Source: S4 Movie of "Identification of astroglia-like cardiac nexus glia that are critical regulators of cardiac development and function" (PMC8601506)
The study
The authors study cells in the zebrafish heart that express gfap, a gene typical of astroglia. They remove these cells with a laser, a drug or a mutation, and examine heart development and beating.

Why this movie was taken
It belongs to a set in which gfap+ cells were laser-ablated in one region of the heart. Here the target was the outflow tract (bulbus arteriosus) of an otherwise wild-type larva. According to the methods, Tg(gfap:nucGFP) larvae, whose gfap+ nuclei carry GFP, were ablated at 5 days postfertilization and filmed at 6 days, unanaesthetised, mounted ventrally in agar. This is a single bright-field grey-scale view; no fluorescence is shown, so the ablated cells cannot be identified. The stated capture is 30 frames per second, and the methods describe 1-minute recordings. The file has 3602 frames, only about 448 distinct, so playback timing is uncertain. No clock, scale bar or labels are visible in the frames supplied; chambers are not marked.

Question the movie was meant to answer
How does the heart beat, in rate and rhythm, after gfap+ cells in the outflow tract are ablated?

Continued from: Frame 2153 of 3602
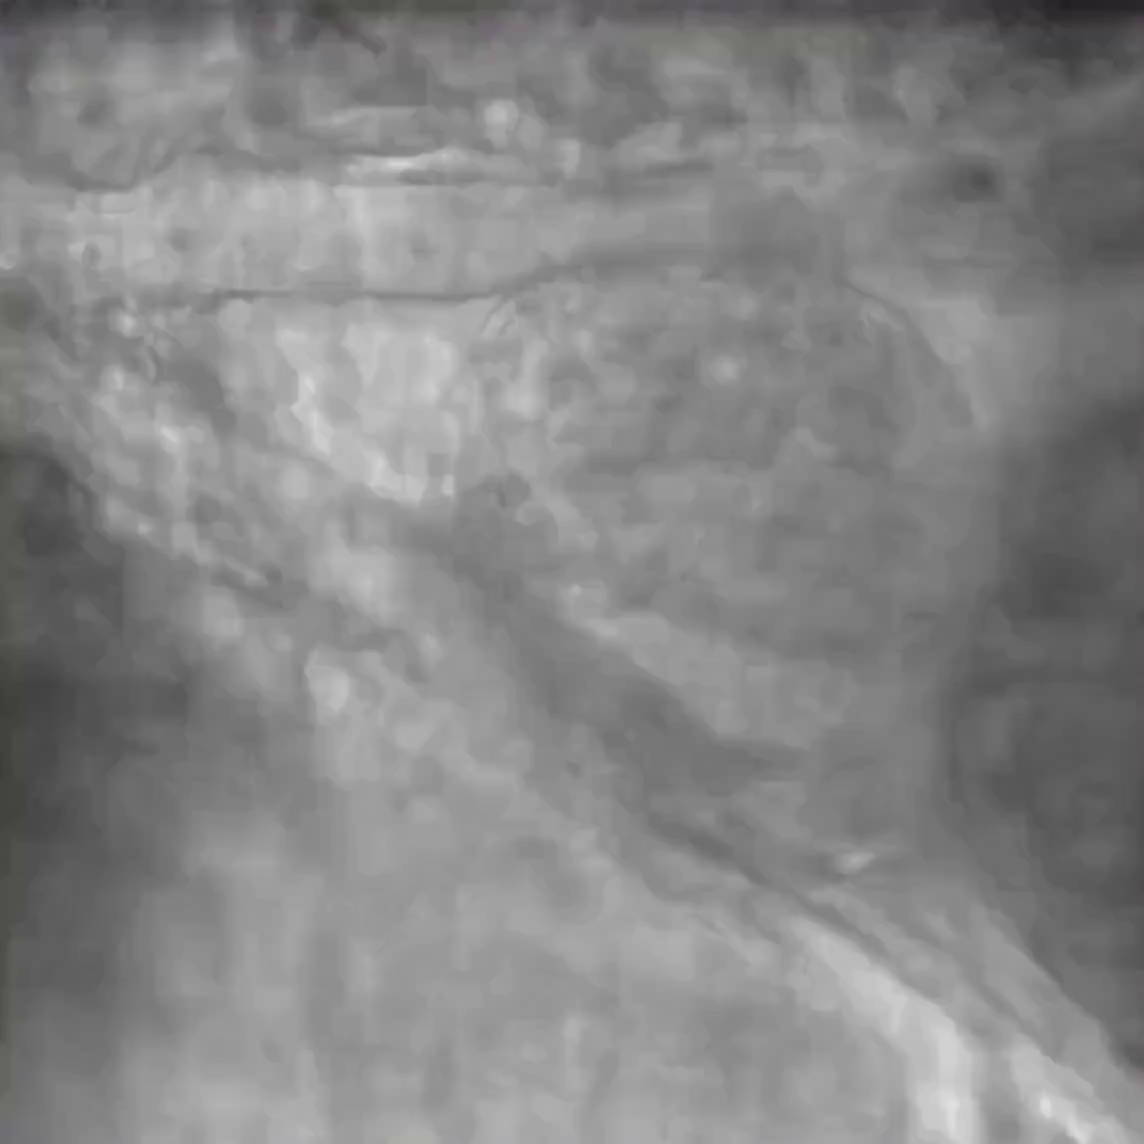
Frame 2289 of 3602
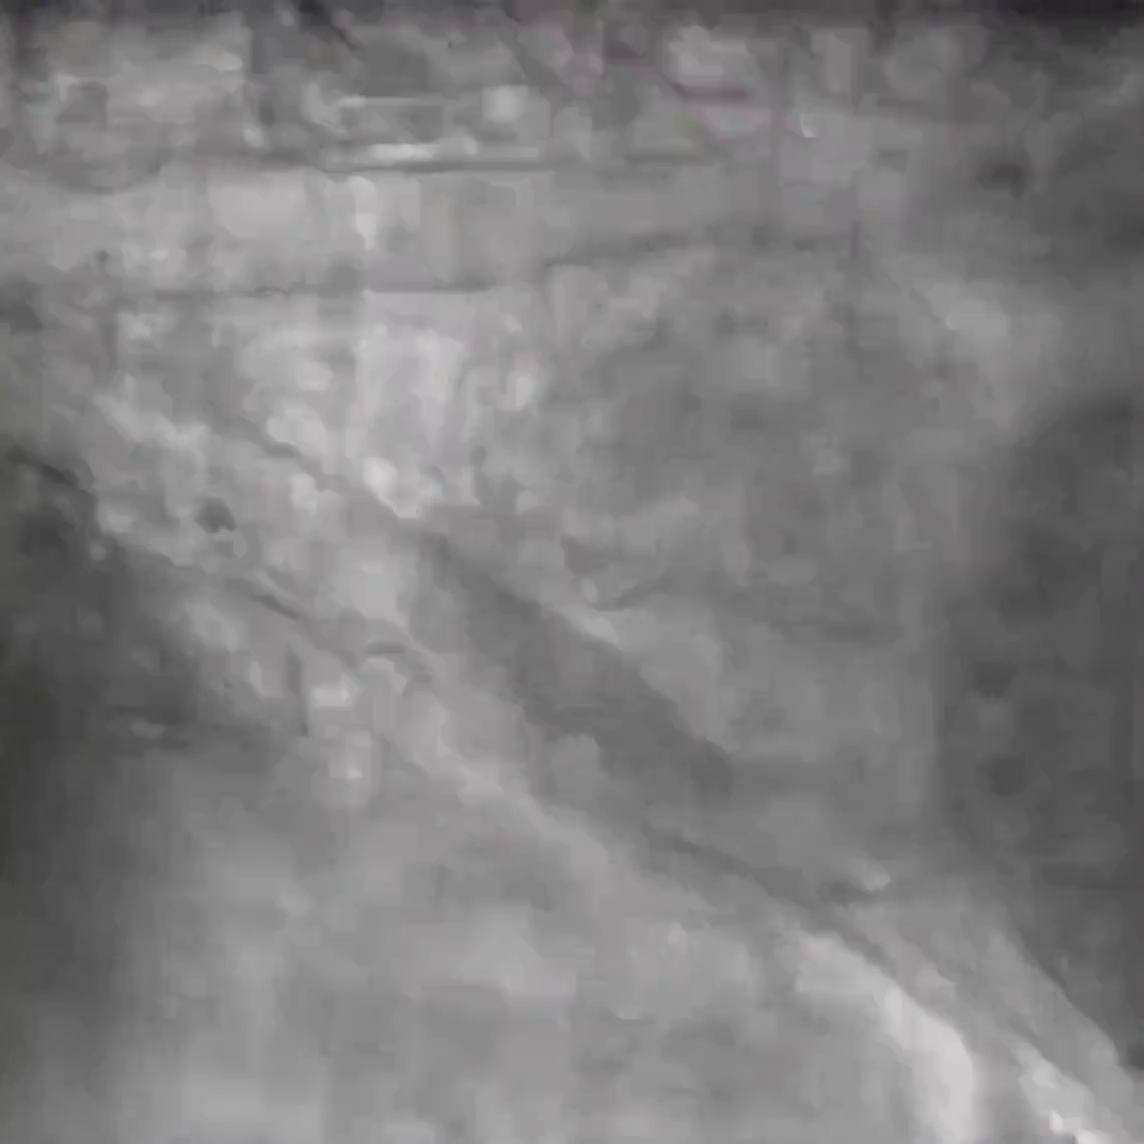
The heart alternates between ejection and filling for six or seven beats, and is full at the end. In ejection the ventricle's outer wall draws in behind a wide pale gap, the probable bulbus becomes a broad sac, and the yolk-side atrial tissue is dark. The wall then moves out, the bulbus recoils to a compact wedge, and the atrial tissue pales as its blood probably enters the ventricle. Both states recur through the whole stretch, so there is no run of contraction followed by a switch to filling, and no pause: the rate remains close to three beats per second.

The folds beside the yolk shift again and again in these two seconds, with and without a filled ventricle. Filled and emptied ventricles both appear with the folds in their usual place, so the swing is cardiac and does not depend on body movement. My last remark that the filling is cardiac therefore holds. Chamber coordination and rhythm persist a day after ablation.

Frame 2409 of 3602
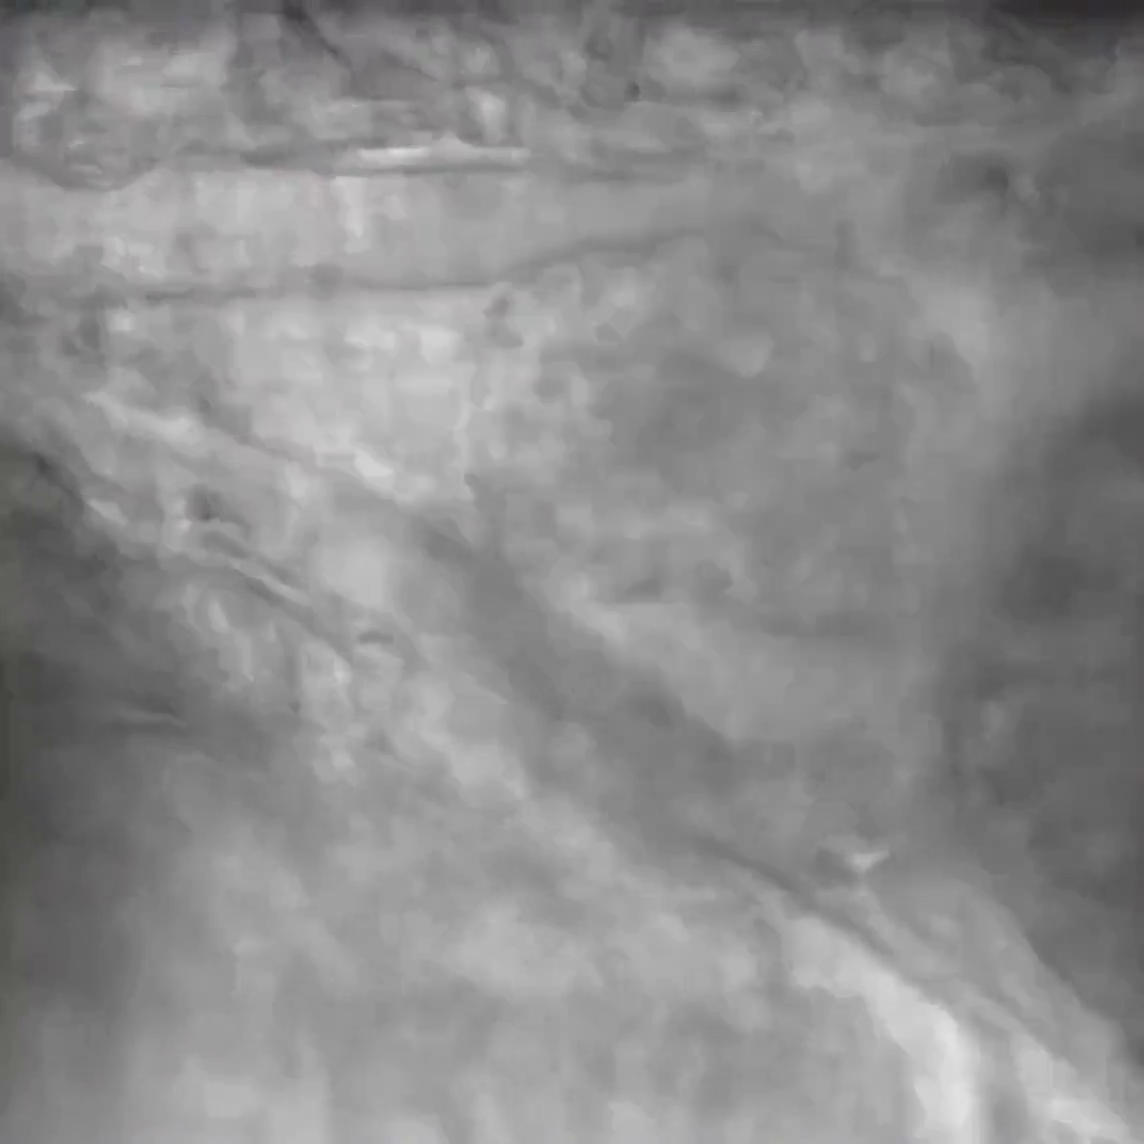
The heart keeps pumping, about six times in these two seconds, and each beat runs through the same ordered series. The ventricle reaches a full, dark form with its arched wall near the pericardium. It then shrinks to a compact outline behind a widened pale gap, loses its crisp rim, and fills again to nearly the earlier shape. It is full once more now. This fits filling, ejection and refilling, and the rate is again about three beats per second.

The probable bulbus and the atrium take part fully. In ejection the bulbus is a long sac with its base drawn toward the ventricle and the atrial tissue on the yolk side is dark and coarsely mottled with blood; in filling the bulbus is compact and that tissue pales. Bulbar stretch is therefore preserved here a day after ablation.

One image is repeated near the end of the stretch, body wall included, so the ventricle's brief stillness there is not a cardiac pause.

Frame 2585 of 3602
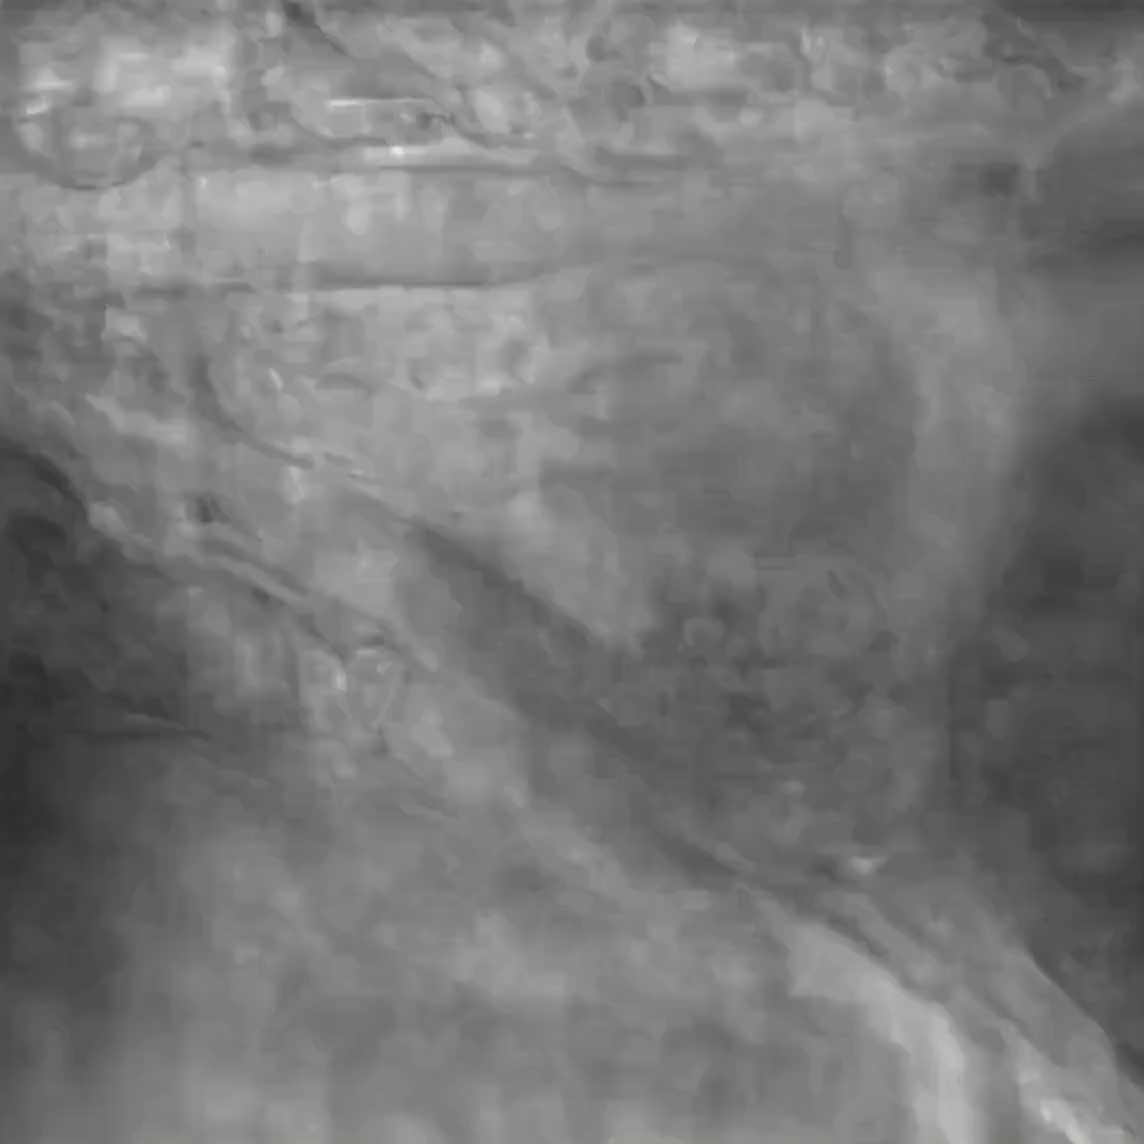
The heart runs through eight or nine beats of filling, ejection and refilling, and ends in another ejection. The ventricle starts broad, with pale tissue between it and the yolk side. As its outer wall draws in behind a widening pale gap, the atrial region becomes dark and mottled, probably as venous blood refills it. The ventricle then returns to a full arch while the atrium pales and narrows, consistent with blood crossing the atrioventricular valve. Next the atrium darkens while the ventricular wall is still outward, and now that wall has pulled in again.

The probable bulbus is once more a long sac with a curved far end, its base drawn toward the ventricle, so outflow stretch continues beat after beat.

Filled, early-ejection and emptied states recur on one steady period, about 2.95 beats per second over these three seconds if the file plays in real time. No contraction is missed, which makes the rhythm here regular and not merely apparently so.

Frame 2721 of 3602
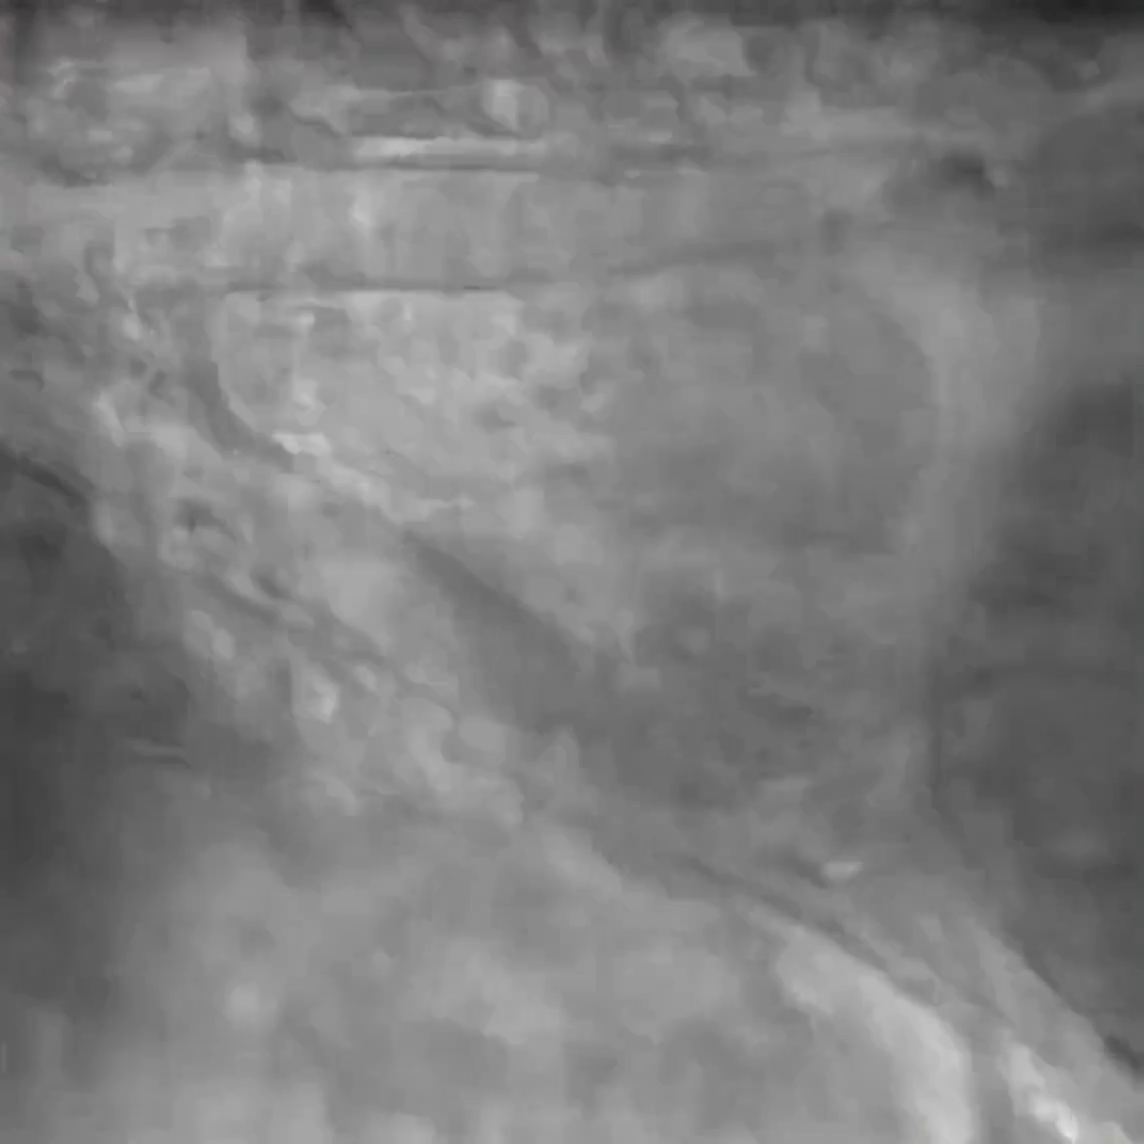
The heart relaxes from ejection into filling, beats six or seven times in all, and ends in another ejection. At first the ventricle's outer wall stays drawn in behind a wide pale gap, with the atrium dark. The wall then moves out, and a pale border opens toward the yolk as atrial blood probably crosses the valve. This border fades and returns with each beat, because the contracting ventricle draws its yolk-side edge inward while the atrium refills beneath it. The atrium darkens before the outer wall visibly pulls in. Now the wall is inward and the probable bulbus is a round-ended sac, repeating the lag seen before.

The folds beside the yolk shift at one filling view and in several others, probably from repeated larval movement. The filled state recurs with the folds back in place, so it is cardiac.

The steady beating of the last notes continues at close to three per second. Views catch the beat at changing phases, so their shapes do not recur at even spacing, but the contractions themselves do. Chamber coordination persists.

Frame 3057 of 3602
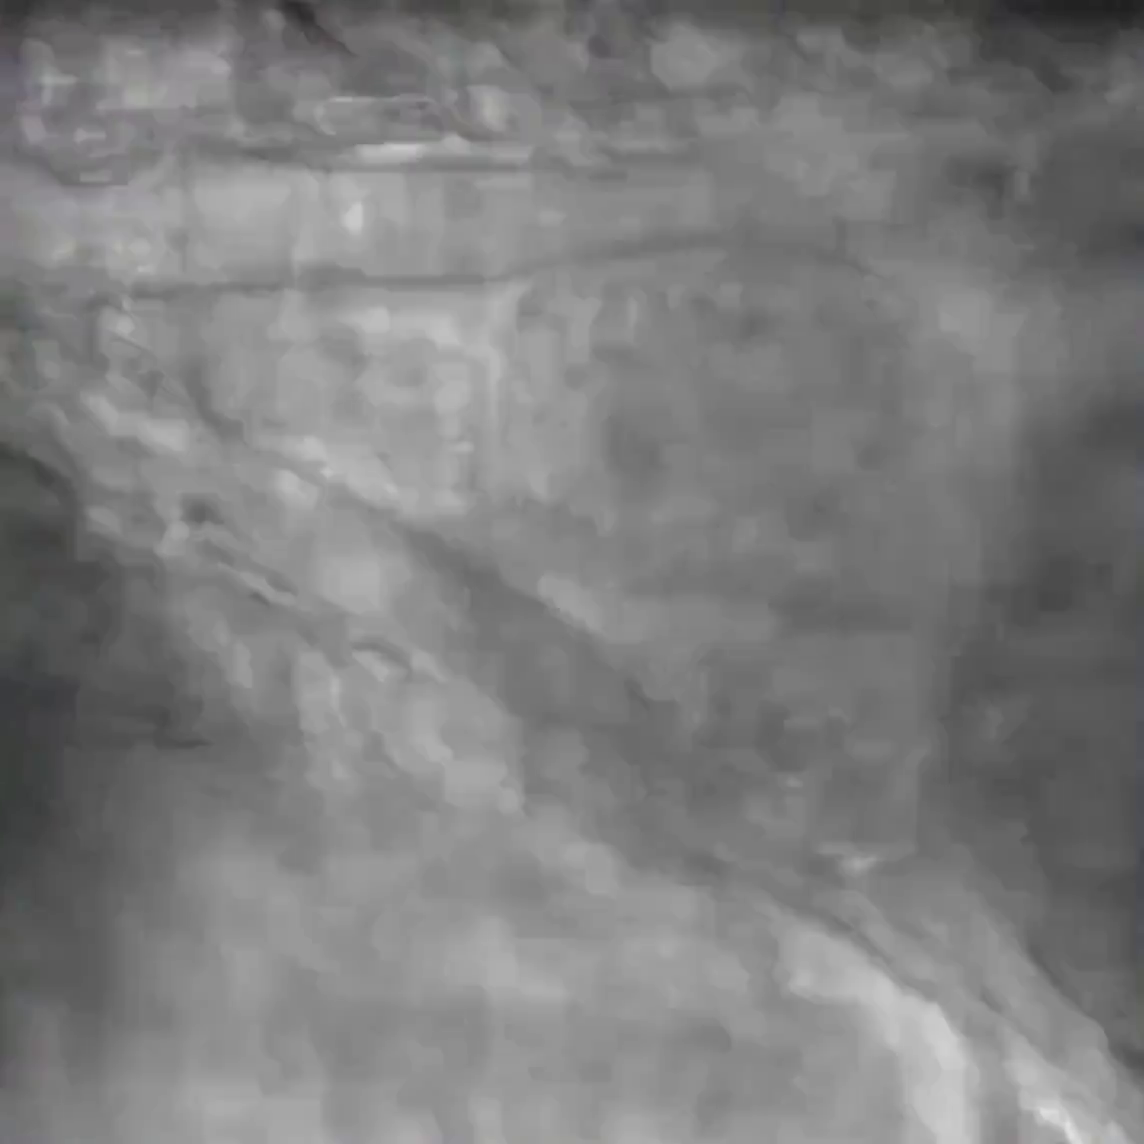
The heart beats sixteen or seventeen times in these five to six seconds and is now filling once more. At first the probable bulbus is a stretched, round-ended sac beside a drawn-in ventricle. It then recoils to a squared, compact form as the ventricle broadens and a pale border opens toward the yolk, as expected when atrial blood enters. Ejection repeats the stretched bulbus and inward wall. Now the bulbus is compact again, with the yolk-side border paler.

The bulbus-ventricle junction lies nearer the ventricle in ejection and retreats in filling, supporting my earlier idea that shortening myocardium pulls the outflow base. A pale band now separates the two compartments; this may be the outflow-valve region, presumably closed during filling, but no leaflets are resolved.

Full bulbar stretch and recoil persist a day after ablation, so outflow elasticity is not grossly lost. The rate is about 2.96 beats per second. Twice the picture is held for a quarter of a second or less, body wall included, and the beats after each hold still arrive on schedule, so the rhythm looks unbroken.

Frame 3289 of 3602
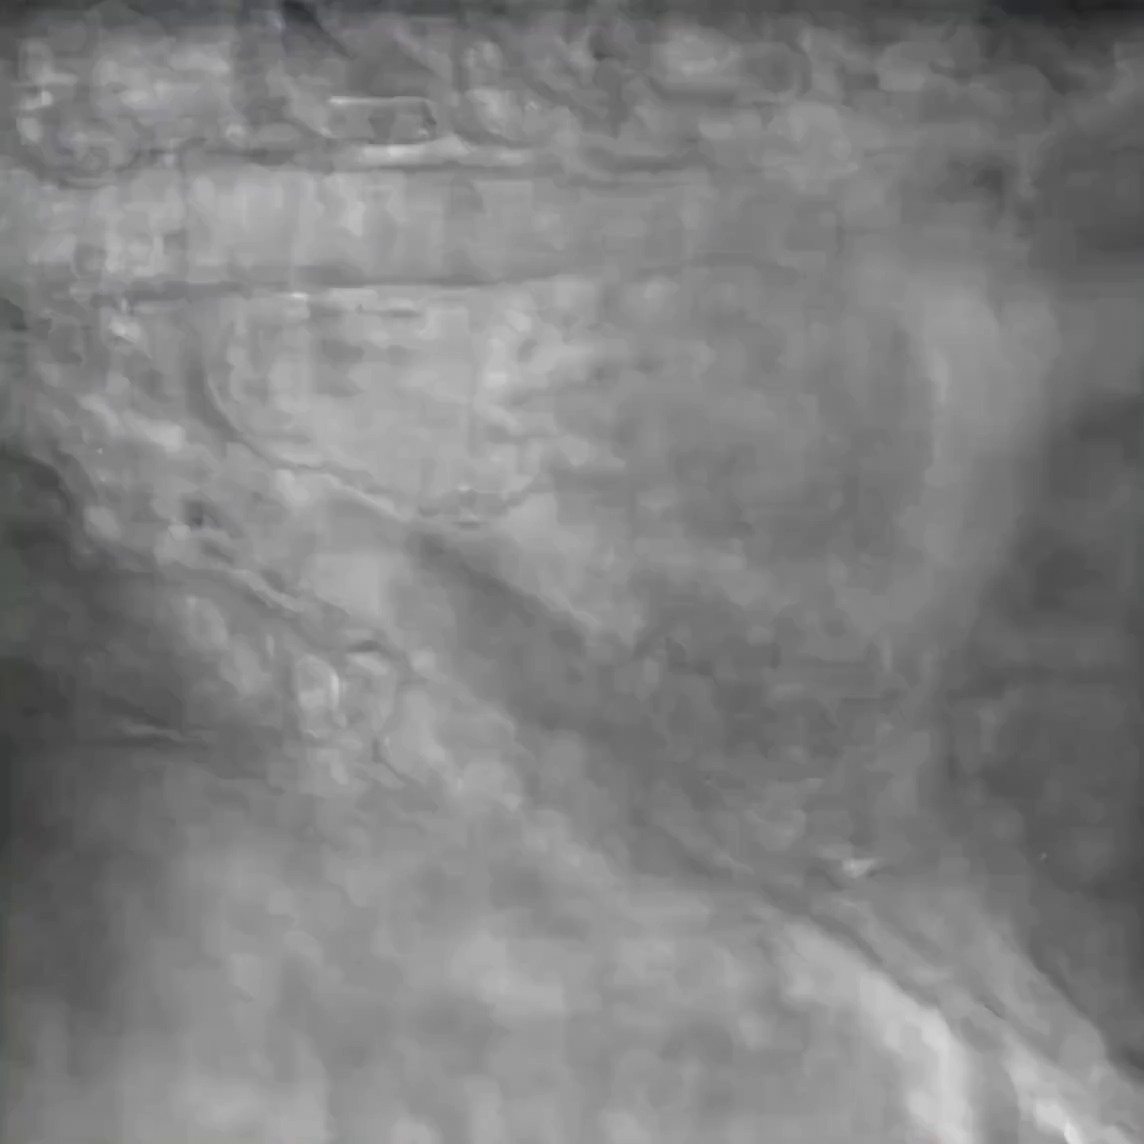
The heart goes through eleven or twelve beats and is now late in an ejection. At first the ventricle rounds up to a crisp arched outline near the pericardium while the probable bulbus stays compact, as expected when atrial blood tops it up. The bulbus then gains a curved far end while that wall is still outward, repeating the early-ejection lag. After the next filling view the bulbus is a long, thin-walled sac, the ventricle's outer wall lies behind a wide pale gap, and the atrial tissue is dark and mottled in two successive views, probably similar phases of different beats.

In ejection the pale band at the bulbus-ventricle junction gives way to finger-like streaks that fan from the outflow base into the ventricle. They may be bunched trabecular muscle or the narrowed blood channels between the trabeculae, converging on an open outflow, which fits my idea of a valve region there, though leaflets remain unresolved.

Chamber coordination and outflow stretch persist a day after ablation, and the beat remains steady at about 2.96 per second.

